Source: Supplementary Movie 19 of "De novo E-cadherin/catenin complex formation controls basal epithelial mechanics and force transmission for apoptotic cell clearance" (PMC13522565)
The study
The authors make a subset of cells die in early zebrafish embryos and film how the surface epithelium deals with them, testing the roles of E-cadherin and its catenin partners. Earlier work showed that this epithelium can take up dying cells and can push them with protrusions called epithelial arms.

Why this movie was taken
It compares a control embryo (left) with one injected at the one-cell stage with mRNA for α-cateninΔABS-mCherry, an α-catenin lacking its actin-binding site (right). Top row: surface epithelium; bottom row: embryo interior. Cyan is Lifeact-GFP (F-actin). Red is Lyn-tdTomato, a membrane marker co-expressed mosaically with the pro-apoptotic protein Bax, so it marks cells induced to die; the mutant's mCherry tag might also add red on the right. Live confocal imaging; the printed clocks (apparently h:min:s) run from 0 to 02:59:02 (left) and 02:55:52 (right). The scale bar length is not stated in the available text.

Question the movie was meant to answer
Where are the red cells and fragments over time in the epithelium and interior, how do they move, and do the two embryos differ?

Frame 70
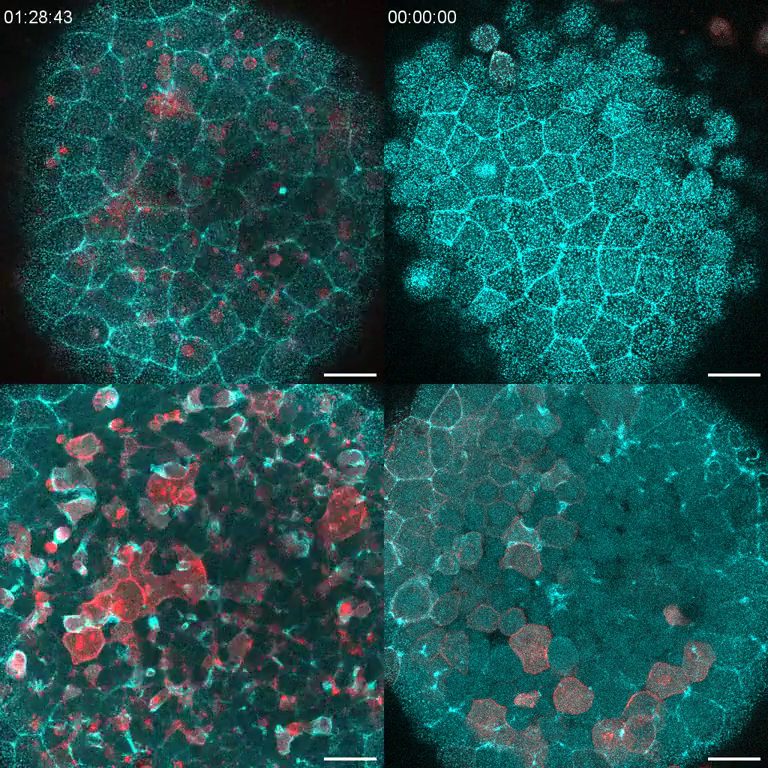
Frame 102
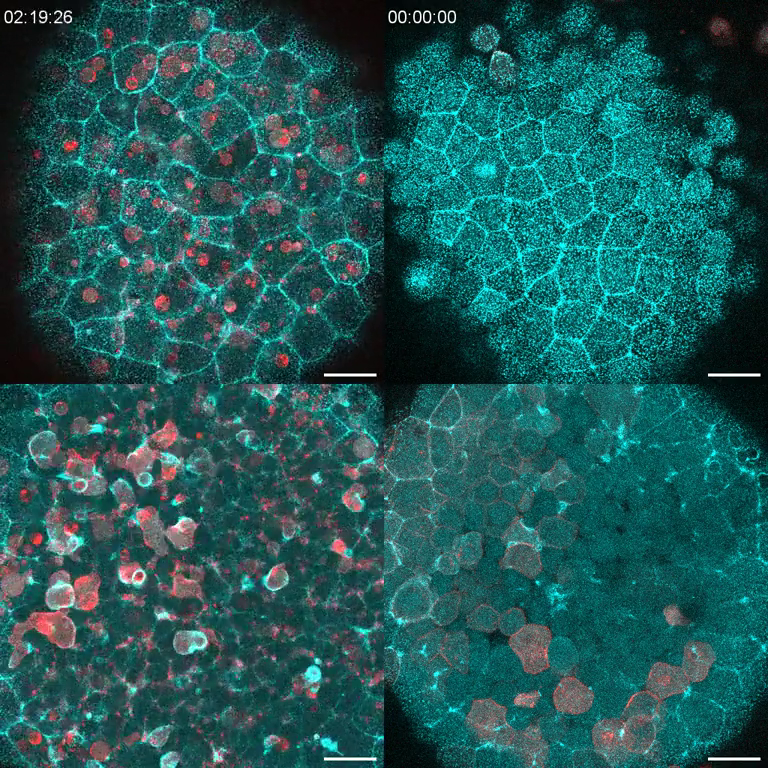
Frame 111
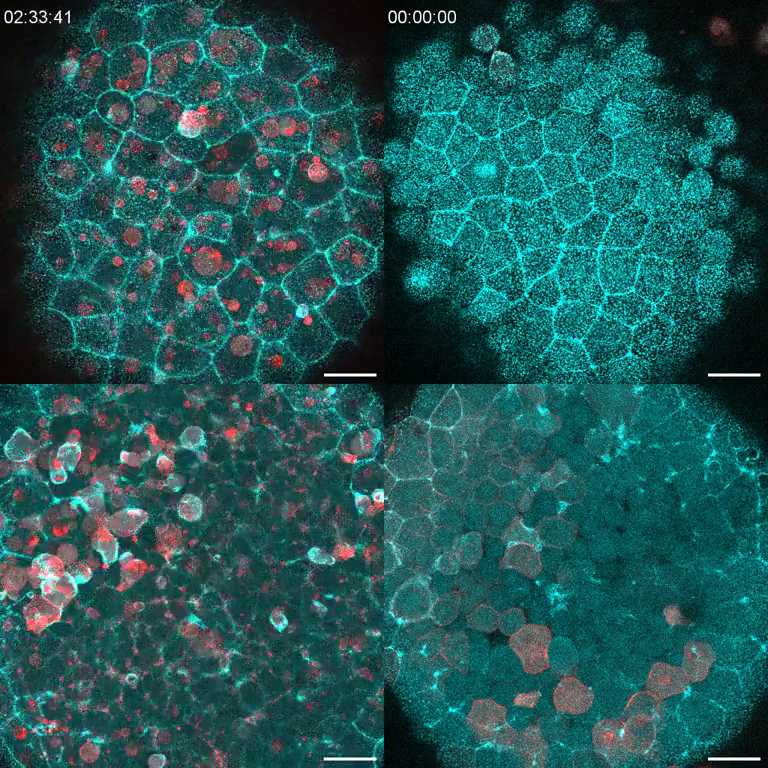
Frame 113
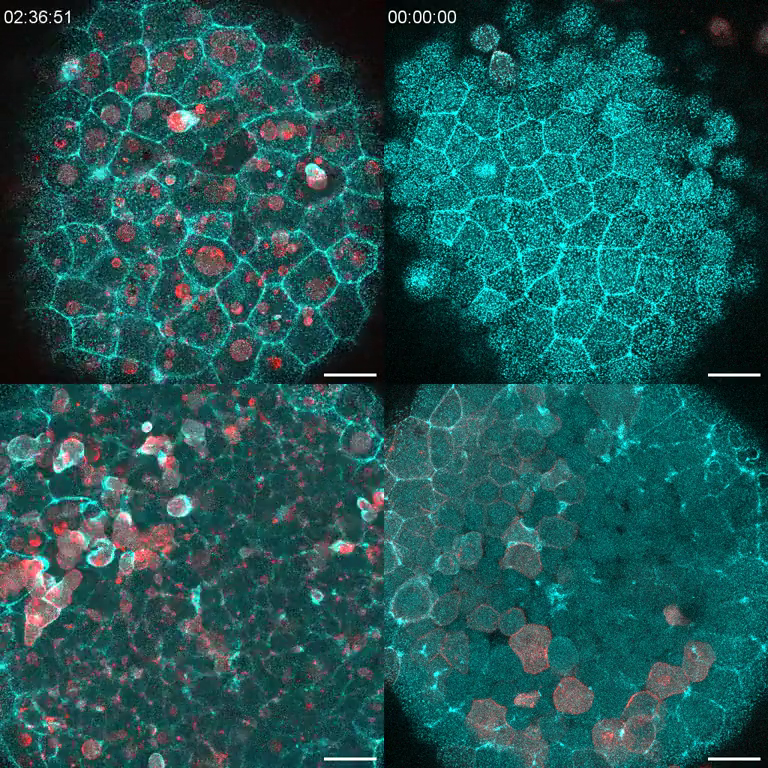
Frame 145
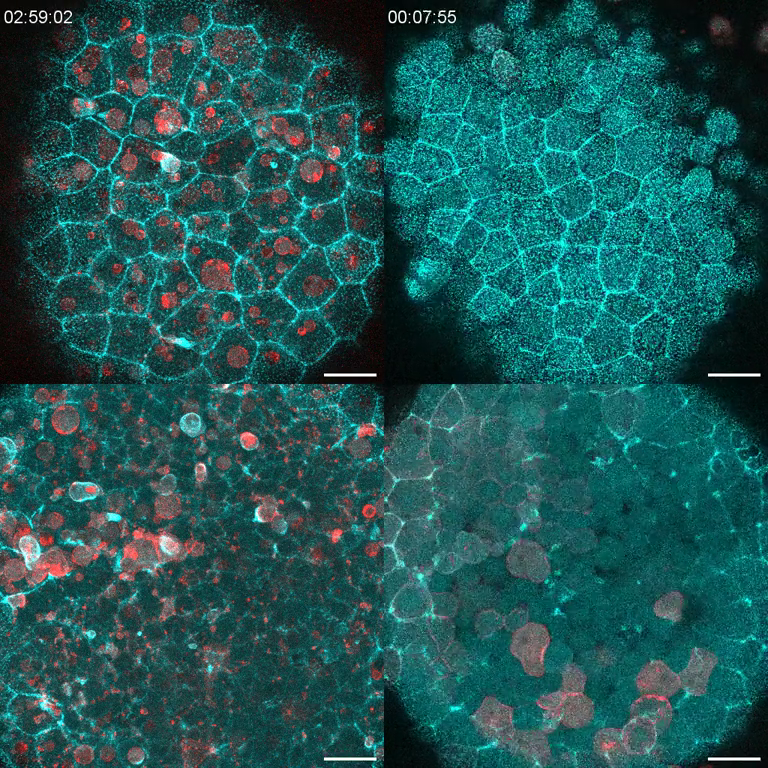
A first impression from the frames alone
Actin caps circle and return on bodies that already sit inside epithelial outlines. Seen: one body lies in a rounded clear space within one epithelial outline. Its Lifeact cap moves from one side to the other and then below (clock 2:44 to 2:51), and a full coat at 2:54 is gone by 2:57. A second body is bare at 2:40, bean-shaped with a complete Lifeact rim at 2:51, and round and bare again at 2:54. Known: actin normally leaves a phagocytic cup after sealing, although repeated actin assembly on closed phagosomes has been reported in macrophages (PMC2920849). Inference: either the swallowed piece is still contractile, so it was taken up before death was complete, or the epithelial host repeatedly squeezes or rotates its phagosome, perhaps to break it up. Both go beyond simple engulfment. Whose actin it is cannot be told, because Lifeact is in both cells.

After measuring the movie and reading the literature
Surface cells rewrap some swallowed bodies in actin
In zebrafish embryos, three of five swallowed-looking bodies that we followed in surface cells (two pieces of dying cells and one fat droplet) lost their actin wrap and were wrapped again minutes later; how common this is was not measured.

What could not be tested comes first. No phagosome marker or z-stack is available, so sealing is inferred; cause, force and function are untested; and phagosomes were not counted systematically. The claim rests on three bodies, chosen because they flashed, out of five measured.

A phagocyte's actin normally leaves once its pocket seals. The first reader saw actin apparently return to bodies inside surface cells and could not say whose it was. The pixels confirm this for the right-hand body: capped at frames 113-114, round and bare for six frames, rimmed and folded at 121-123, round and bare by 126. For the upper body only half holds. Its cap circles about 275 degrees in 8 minutes, spreads at frame 124 and fades, but it is never bare in between, it is still arriving early on, and it appears in the interior slice too. A settled phagosome nearby stays bare.

Two other movies bear on whose actin it is. In Movie 8 only the epithelium carries Lifeact, and one body there is coated, bare and recoated, peaking at frames 52, 57 and 63, about 7-9 minutes apart. In Movie 13 the target is lipid without a cytoskeleton; one aggregate inside a cell is rimmed at frame 82, bare, rimmed less at 87, then only faintly. So the host can do this, and a living target is not required. That the host does it in the main movie is an inference.

Some measurements went against the reading. Coats deform the right-hand body and the Movie 8 body, but the lipid's measured shape barely changes at its two clear coats. Host background dims significantly with the coat for the right-hand body only; it does not for the upper body or in the final Movie 8 test, and a control cell dimmed without a coat. No body broke up. Pushing rests on the upper body alone.

The paper does not describe recoating in the text and legends searched, nor in Supplementary Figure 2, where epithelial rings are called cups. Its main figures were not available, and other supplementary figure pages were not opened. The nearest paper opened, PMC2920849, reports repeated actin flashes on fungal phagosomes in macrophages and cites earlier cases in cultured epithelial cells and on beads. What is left as new is the setting: dying-cell and lipid bodies in the epithelium of a living embryo. This is a new case of a known kind. Following every phagosome in the epithelium-only line with a PI3P marker would settle sealing and frequency.

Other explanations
1. Swallowed piece still contractile: about 10% for B, more for A. For: Lifeact is in both cells, and Bax cells in the interior have actin rims. Against: recoating with epithelium-only Lifeact (1 body) and on lipid (1 body). These show the host can do it, not that the piece in the main movie does not.
2. Unfinished or repeated cups, bodies beneath the cell, or release and re-uptake: about 12% for B, about 35% for A. For: A is in both slices and still arriving; no sealing marker; authors call epithelium-only rings cups. Against: B and the Movie 8 body stay inside one outline, round and bare, between coats.
3. Neighbouring cells passing by: under 5%; rims follow the outline of the body, folds included.
4. Focus, bleaching, splicing, scaling: under 5% for the coats; a settled phagosome stays at 0.00. Focus remains open for the host dimming.
5. Entosis-like living inner cell: under 5%; a lipid body recoats too.

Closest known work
Nearest opened: PMC2920849 (passages): repeated actin flashes on Cryptococcus phagosomes in macrophages, WASP-Arp2/3 dependent. Same: actin comes and goes repeatedly on phagosomes. Different: cultured macrophages, live fungus, median three flashes in 18 h, tied to membrane permeabilisation and expulsion. It describes Yam and Theriot 2004 (Listeria phagosomes in epithelial cells) and Liebl and Griffiths 2009 (latex beads, macrophages); neither could be opened. So epithelial hosts and inert cargo are each already known separately. 
PMC10581180 (abstract only): actin folds hyphae inside phagosomes. 
PMC13522565 (source): actin cups at uptake. 
Left as new: recoating of apoptotic-cell and lipid bodies by the epithelium of a living embryo, in three bodies; not returned by searches 25-27, 32, 33, 37-39. A remembered report on actin flashes deforming macrophage phagosomes was not returned and stays a lead.

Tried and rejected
Body A as the main case: rejected; no bare interval, caps overlap with arrival. 
First Movie 8 segmentation: failed at 50-51, 56, 58-61 (host rho there -0.47 to -0.60); redone, where the host effect was no longer significant. 
Host dimming as proof of host actin: dropped. 
Break-up, and a regular clock: dropped; areas constant, and intervals run from 7 to 14 min with at most three peaks per body. 
Pushing: kept only as a lead from body A. 
Earlier wording that membrane damage is not needed: removed, since it was never measured. 
Movie 17: uptake and recoating not separable. 
No systematic count of phagosomes was made.

